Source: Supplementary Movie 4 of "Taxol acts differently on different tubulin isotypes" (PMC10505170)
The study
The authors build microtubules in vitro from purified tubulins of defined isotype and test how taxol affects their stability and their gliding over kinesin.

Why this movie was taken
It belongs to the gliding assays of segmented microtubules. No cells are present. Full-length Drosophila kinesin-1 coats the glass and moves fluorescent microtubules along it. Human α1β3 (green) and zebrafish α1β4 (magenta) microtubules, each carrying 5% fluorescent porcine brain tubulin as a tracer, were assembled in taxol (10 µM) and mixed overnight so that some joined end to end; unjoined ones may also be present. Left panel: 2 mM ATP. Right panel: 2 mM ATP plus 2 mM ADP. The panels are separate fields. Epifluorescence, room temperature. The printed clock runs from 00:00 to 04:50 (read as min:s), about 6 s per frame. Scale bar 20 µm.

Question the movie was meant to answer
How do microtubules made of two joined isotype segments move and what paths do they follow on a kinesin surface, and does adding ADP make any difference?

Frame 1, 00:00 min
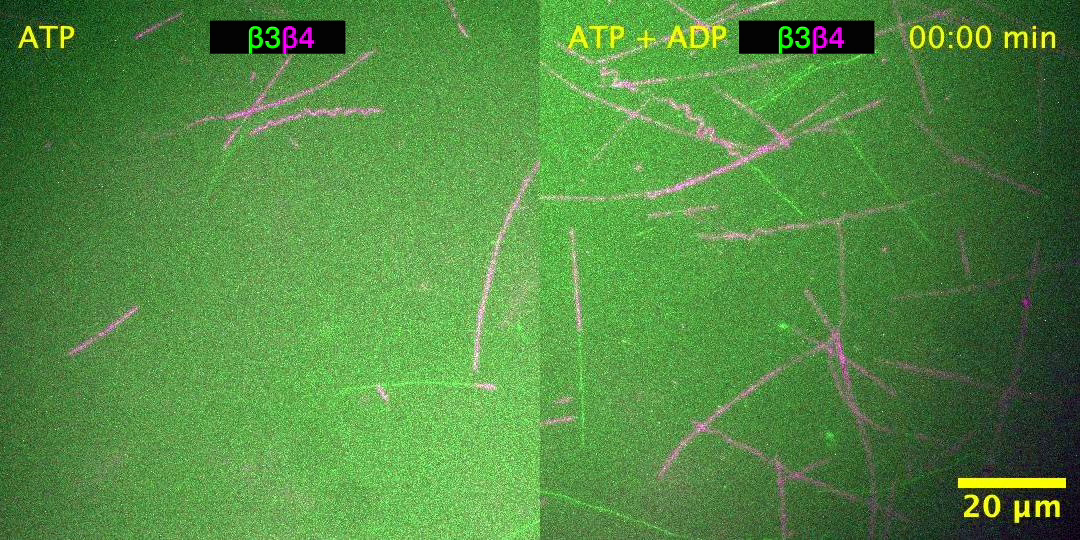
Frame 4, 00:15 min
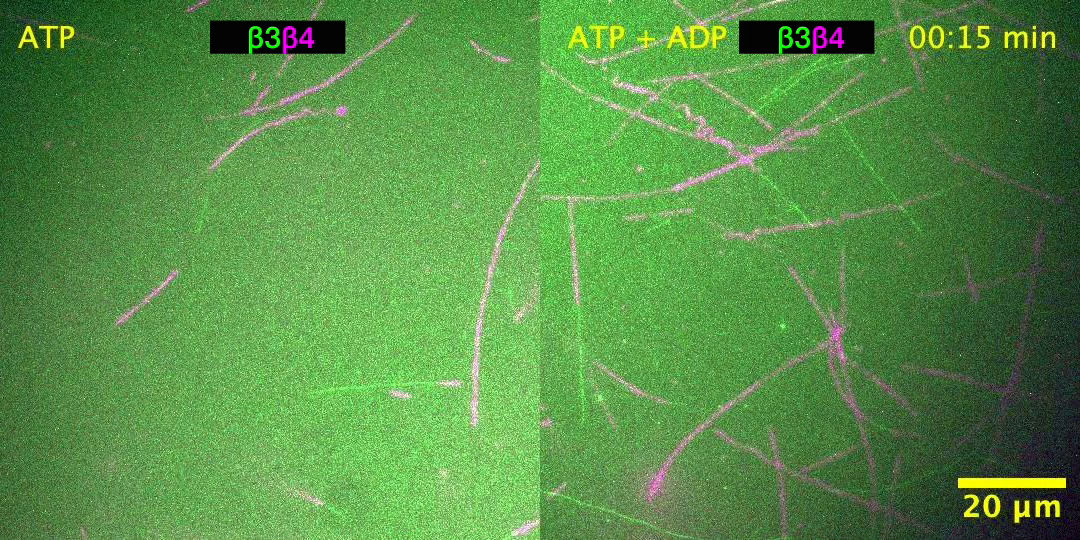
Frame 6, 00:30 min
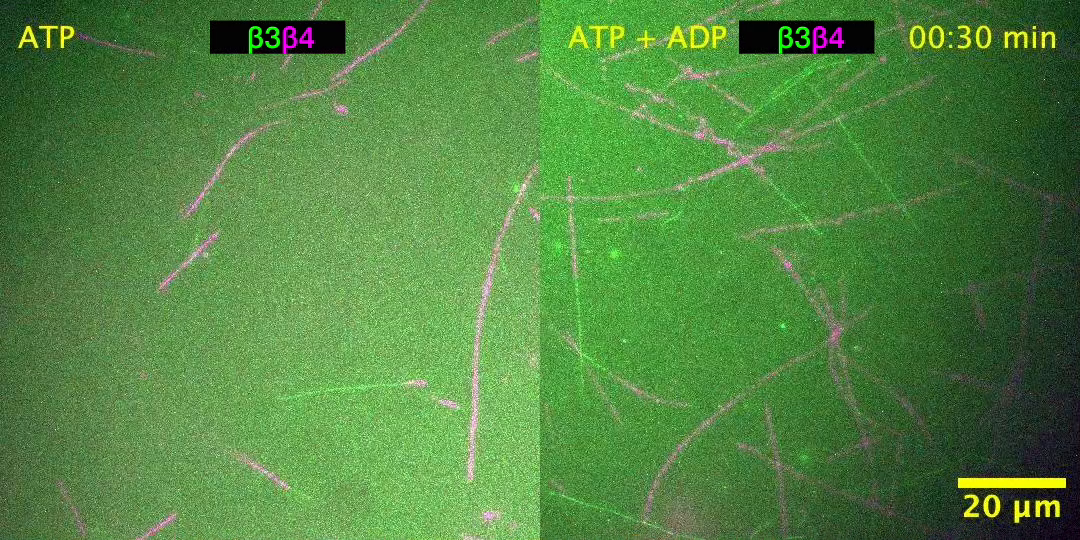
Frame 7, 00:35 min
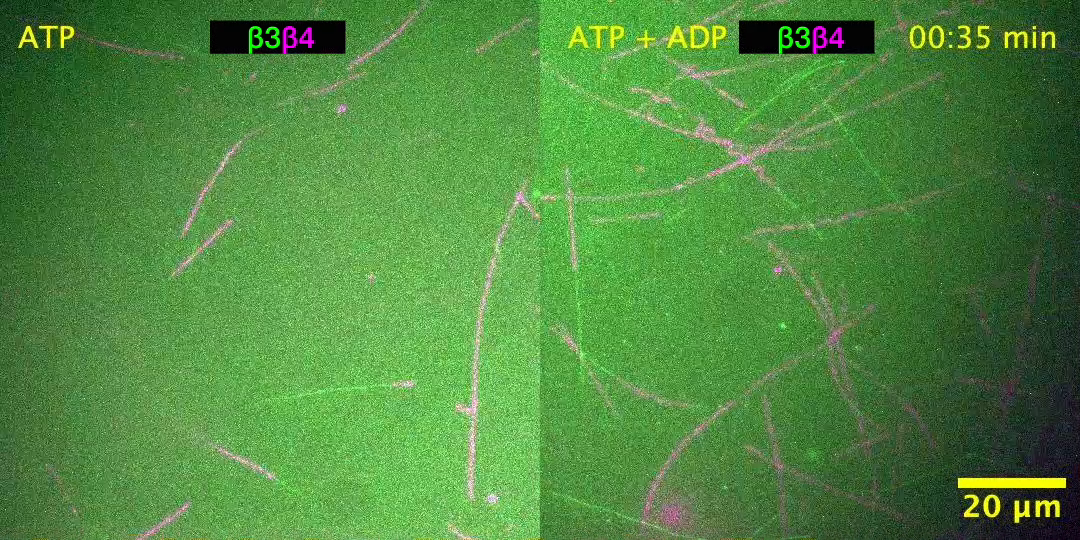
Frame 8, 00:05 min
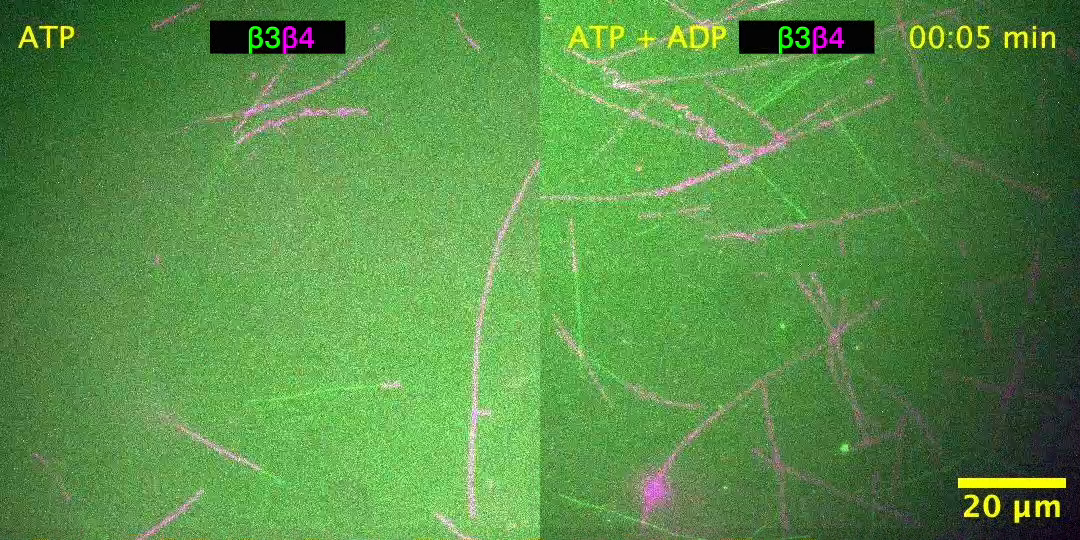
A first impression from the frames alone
Β4 lattice glides about 1.5 times faster than β3 on the same motor bed. Seen: with ATP, β4 runs at about 0.65-0.7 µm/s and β3 at about 0.44 µm/s. The ranking repeats in every interval measured and holds for unjoined filaments. Established: simple tubulin dimer spacing differs by only a few percent between lattice states, so step length alone cannot give this ratio. Inference: the lattices, perhaps through different structural responses to 10 µM taxol, change kinesin's stepping or detachment kinetics. Tail sequence and species also differ and are confounded here.

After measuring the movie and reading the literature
Β4 microtubules glide faster than β3 ones
In taxol, microtubules made of β4 tubulin slide over the same kinesin motors about 1.6 times faster than those made of β3 tubulin; this is real, and it is a headline result that the source paper already reports and plots.

A kinesin-coated surface pulls every microtubule that lands on it, so two kinds in one field can be compared on the same motors. The first reader saw zebrafish β4 filaments outrun human β3 filaments. That is correct for the filaments I could follow.

With ATP, five β3 or β3-led filaments moved at 0.40-0.43 µm/s and five β4 filaments at 0.67-0.70 µm/s. A sixth β4 filament first read 0.45; the frames showed that the tracker had jumped to crossing filaments, and its trailing end gave 0.71. The ratio is about 1.65. Most green filaments carried a β4 tail at some time, so 'isolated β3' rests on three: one lone throughout and two followed without a clear tail, at 0.39-0.42. With ADP the order was the same, but on three β4 tracks and two faint green ends. The clock is uneven, which affects both isotypes alike.

Movie 6 shows each isotype alone. Among tracks of at least three links, β3 had a median of 0.421 µm/s and β4 0.660; 2 of 44 β3 and 28 of 30 β4 tracks exceeded 0.55. Going the other way, automated linking of the noisy two-colour movies found no difference in Movie 4 and a reversed order for β3 and brain tubulin with ADP in Movie 5. It fails on green filaments that are plainly visible, so I set it aside.

The paper makes this its central result. Figure 4a plots β3 at 431 and zebrafish and human β4 at 766 and 742 nm/s in 10 µM taxol; in GMPCPP both run near 700. Figure 5d gives 672 for zebrafish β4, and Figure 6 draws the slow and fast states. Human β4 removes species as the main cause; GMPCPP shows β3 can be a fast track; lower taxol slows β4. This supports a lattice state that taxol induces in β4 but not β3. Expansion itself was not measured, nor was the kinesin step that changes. Published repeats differ by about 2%, so longer steps cannot suffice and faster cycling is inferred. A tail effect confined to GDP-taxol lattices remains possible.

Elsewhere, human β3 microtubules glided at 0.65 µm/s in taxol on native KIF5, so the slow speed may depend on motor or buffer. The observation is real and repeatable, and already measured, plotted and interpreted in the source paper.

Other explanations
1. Tracking, clock or scale artefact. For: automated green tracking in Movie 4 shows no difference. Against: clear kymographs, shared clock and scale, and Movie 6 by a different method. About 1%.
2. Motor density or position. Against: β4 in the dim left ran at 0.71 in the same field; Movie 6 agrees but in separate fields. No regression on position was run. About 2%.
3. Drag or push from joined segments. For: most green filaments had a β4 tail at some time; G2 ran slightly faster after losing it (0.374 to 0.424, intervals overlap slightly). Against: lone β3 stays near 0.42 and single-isotype panels repeat the gap. Under 2% as main cause.
4. Tracer dye. Against: Movie 6 gives the same speeds, but I could not establish which dye each panel used. About 2%.
5. Species. Against: Hs β4 742 is near Dr β4 766 nm/s (Fig. 4a). Under 2%.
6. C-terminal tail or other fixed sequence effect. For: Fig. 6a shows the tails differ. Against: near-equal speeds in GMPCPP; cited swaps of β3 tails left kinesin-1 velocity unchanged. An effect confined to GDP-taxol is not excluded. About 5%.
7. Longer step. Against: repeats about 81.5 against 82.7-83.1 Å, about 2% at most, cannot give 60%. Under 1%.
8. Protofilament number or taxol occupancy: not tested. About 5%.

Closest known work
Nearest: PMC10505170 (source, opened): same movie, isotypes and contrast, plotted from 242-950 instantaneous velocities per group. Left as new: nothing of substance; only per-filament values in Movie 4 and an uncertain β4 against β3 pair with ADP.
PMC4735607 (opened): human TUBB3 microtubules glide at 0.65 ± 0.08 µm/s on native KIF5 in 10 µM taxol, faster than β3 here; different kinesin and buffer, no β4. It warns that 0.42 is not a universal β3 speed.
PMC4933209 (opened): α1A/βIII GMPCPP repeat 82.7 Å, brain 83.1 Å; no gliding.
PMC9617967 (opened): Tubb3 knockdown raises Tubb4 and KIF5C motility in neurons; same direction, but polyglutamylation also changes.
PMC12186500 (opened): review citing the isotype difference.
PMC4117587 could not be opened.

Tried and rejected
Automated endpoint linking on Movies 4 and 5: green results went against the finding (Movie 4 ATP green 0.637 against magenta 0.633; Movie 5 ADP β3 0.241 against brain 0.204). Rejected because the green channel is noisy and the method fails on β3 filaments plainly seen at about 0.42. Track M6 (0.449) was rejected after viewing the frames and refitting. Even 6 s spacing was replaced by label time. Frame 8 may carry some older content at the top of the image; excluding it was not tested.

